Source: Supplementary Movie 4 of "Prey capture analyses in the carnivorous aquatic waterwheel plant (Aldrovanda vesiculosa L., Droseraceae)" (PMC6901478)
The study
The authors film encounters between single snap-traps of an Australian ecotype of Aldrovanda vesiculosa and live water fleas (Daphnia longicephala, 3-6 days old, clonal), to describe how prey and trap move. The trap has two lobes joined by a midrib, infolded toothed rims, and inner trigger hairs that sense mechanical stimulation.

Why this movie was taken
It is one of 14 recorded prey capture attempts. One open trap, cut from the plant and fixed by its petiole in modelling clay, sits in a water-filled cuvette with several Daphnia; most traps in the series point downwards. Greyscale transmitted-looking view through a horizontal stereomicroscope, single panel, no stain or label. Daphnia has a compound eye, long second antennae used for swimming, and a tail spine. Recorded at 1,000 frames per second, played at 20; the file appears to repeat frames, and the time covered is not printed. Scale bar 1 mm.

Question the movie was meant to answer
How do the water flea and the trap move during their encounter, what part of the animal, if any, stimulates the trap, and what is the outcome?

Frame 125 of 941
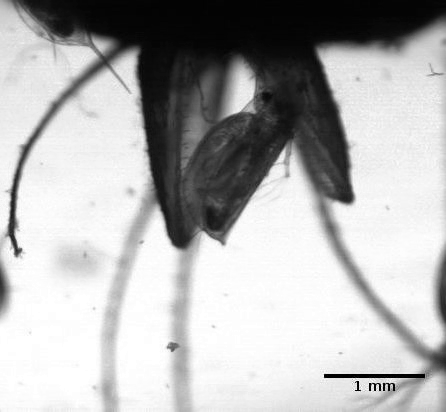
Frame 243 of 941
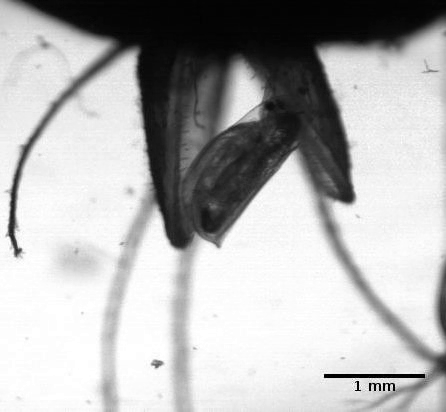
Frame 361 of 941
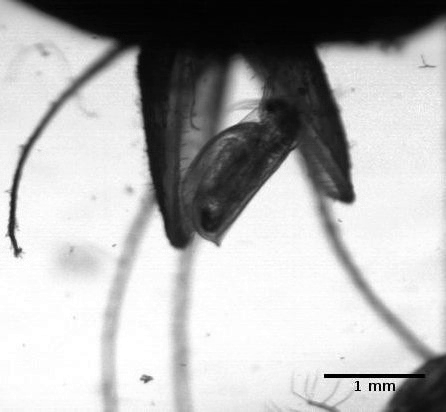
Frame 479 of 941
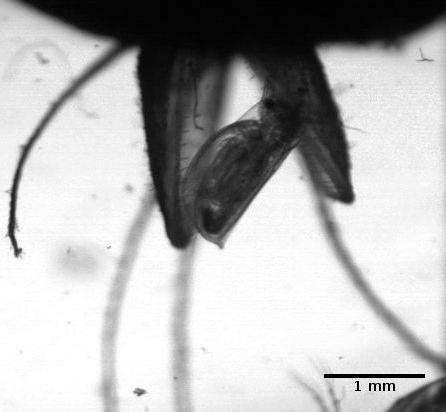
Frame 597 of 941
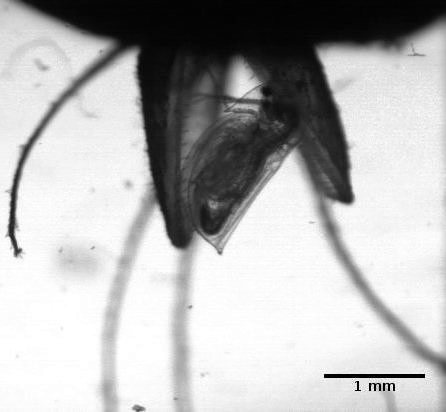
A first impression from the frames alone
The trap stays open for most of the film with a lodged, stroking animal inside it. Seen: the head overlaps the shorter lobe, the rear carapace lies at the longer lobe's margin, and antennae repeatedly cross the gap, yet the lobe tips do not move until about frame 830. Closure then takes only tens of frames. Known: bending trigger hairs excites this trap. Inference: simple body contact is not enough. The animal may be resting on insensitive rim tissue, missing the hairs in depth, or bending them too slowly or too weakly. Such selectivity would spare the trap from firing at drifting objects.

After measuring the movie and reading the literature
Trap waits while water flea lies inside
In one film, a waterwheel plant trap stayed open for about 0.8 seconds while a water flea lay across its mouth and at times beat its antennae, then snapped shut in about 20 milliseconds; the paper already reports this delay.

What could not be tested comes first: this single view cannot show which trigger hairs are touched, and no electrical record exists. The cause of the wait is therefore open.

The waterwheel plant snaps shut when hairs deep inside its trap are bent. In this one film a water flea lies across the mouth and the trap does not move. That observation holds. Lobe edges stay within one to three pixels from frame 125 to 780, and the same measurement catches the snap, which begins at about frame 831 and shifts the shorter lobe by about 0.36 mm in about 20 frames (scale).

I found no repeats among the frames decoded. Stroke times agree roughly with the paper's plot if the first 0.76 s is missing, and the closure matches the printed 21 ms. The real stay inside was 1,411 ms, longer than the clip. One correction: the animal is not stroking throughout. The gap is nearly quiet from about frame 115 to 520.

The first reader inferred that body contact is not enough. This event fits that, and the paper gives an ordinary account: prey at the trap margin, hairs in the central region, firing by an antenna movement. But strokes near frames 98 and 545-660 also reached high into the trap and failed, so body position alone does not explain the wait. The paper notes that some traps need more than one touch. Slow or weak bending is untested here; such limits are measured in the Venus flytrap.

One detail is not in what I read of the paper. A filament inside the longer lobe, present from the start, swings about 0.2 mm as an antenna crosses it at frames 575-620, returns by about 655, and the lobes stay still for another 210-250 frames. Against reading it as a trigger hair: it had already drifted before the crossing, carries nodules, has a hidden base, and hardly moves during the last strokes. I found no hair dimensions to compare. I give the hair reading 35 percent, from one filament and one large swing.

By eye, waiting recurs in two of four other clips; two could not be judged. The paper gives stays of 179 to 2,362 ms in 13 attempts. The delay is real but already tabulated and plotted, so I score it low. A side view or a microscope image of the filament would settle what it is.

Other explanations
These can overlap, so the figures do not add to 100%.
1. Several stimuli are needed (about 40%). For: closure follows many strokes, and the paper says some traps need one touch, some two, some more. Against: no hair contact is identified, and the visible filament moves under 4 px during the last strokes, so any final stimulus was elsewhere.
2. Bends too slow or weak (about 15%). For: Venus flytrap hairs have displacement and speed thresholds. Against: the large filament swing took about 30 ms; force is unknown, so not tested.
3. The filament is an alga or debris (about 50%), in which case it says nothing about excitability. For: nodules on it, drift without visible antenna contact, hidden base. Against: it swings back to its resting place, and the paper lists PCA 5, 7 and 14, not 4, as heavily overgrown.
4. A sluggish or damaged trap (about 10%). Against: a 21 ms closure is within the usual range. It does not exclude a sensing fault.
5. Splice or repeated frames (under 3%): against, checks.
6. Selectivity that spares the trap from drifting objects: not tested. The paper proposes hair position as such a precaution.

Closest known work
Nearest opened paper: PMC6901478 (the source, opened): same event and same delay, measured, plotted and discussed. What is left as new is only the filament swing, which is unidentified.
PMC7351144 (opened in passages), Venus flytrap: bends below a displacement threshold do not close the trap, and whether one bend is enough depends on speed. Same: touch alone may not suffice. Different: other genus, robotic probe, electrical recording.
PMC9958864 (opened by search words, no match for trigger or sensory hairs).
Search openings only, not read: PMC8595191, PMC7795956 (Venus flytrap hair mechanics), PMC5431978 (Utricularia prey capture).

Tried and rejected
A dynamic-programming filament tracker jumped to the antenna and background after about frame 500. A first ridge search locked onto a static lobe band. The local tracker lost the line at rows 92 and 108 at about 585-645, so only row 86 is quoted, with row 80 similar. Region differences in four other movies did not separate prey from lobe motion. Searches for Aldrovanda hair dimensions and action potentials gave nothing usable.

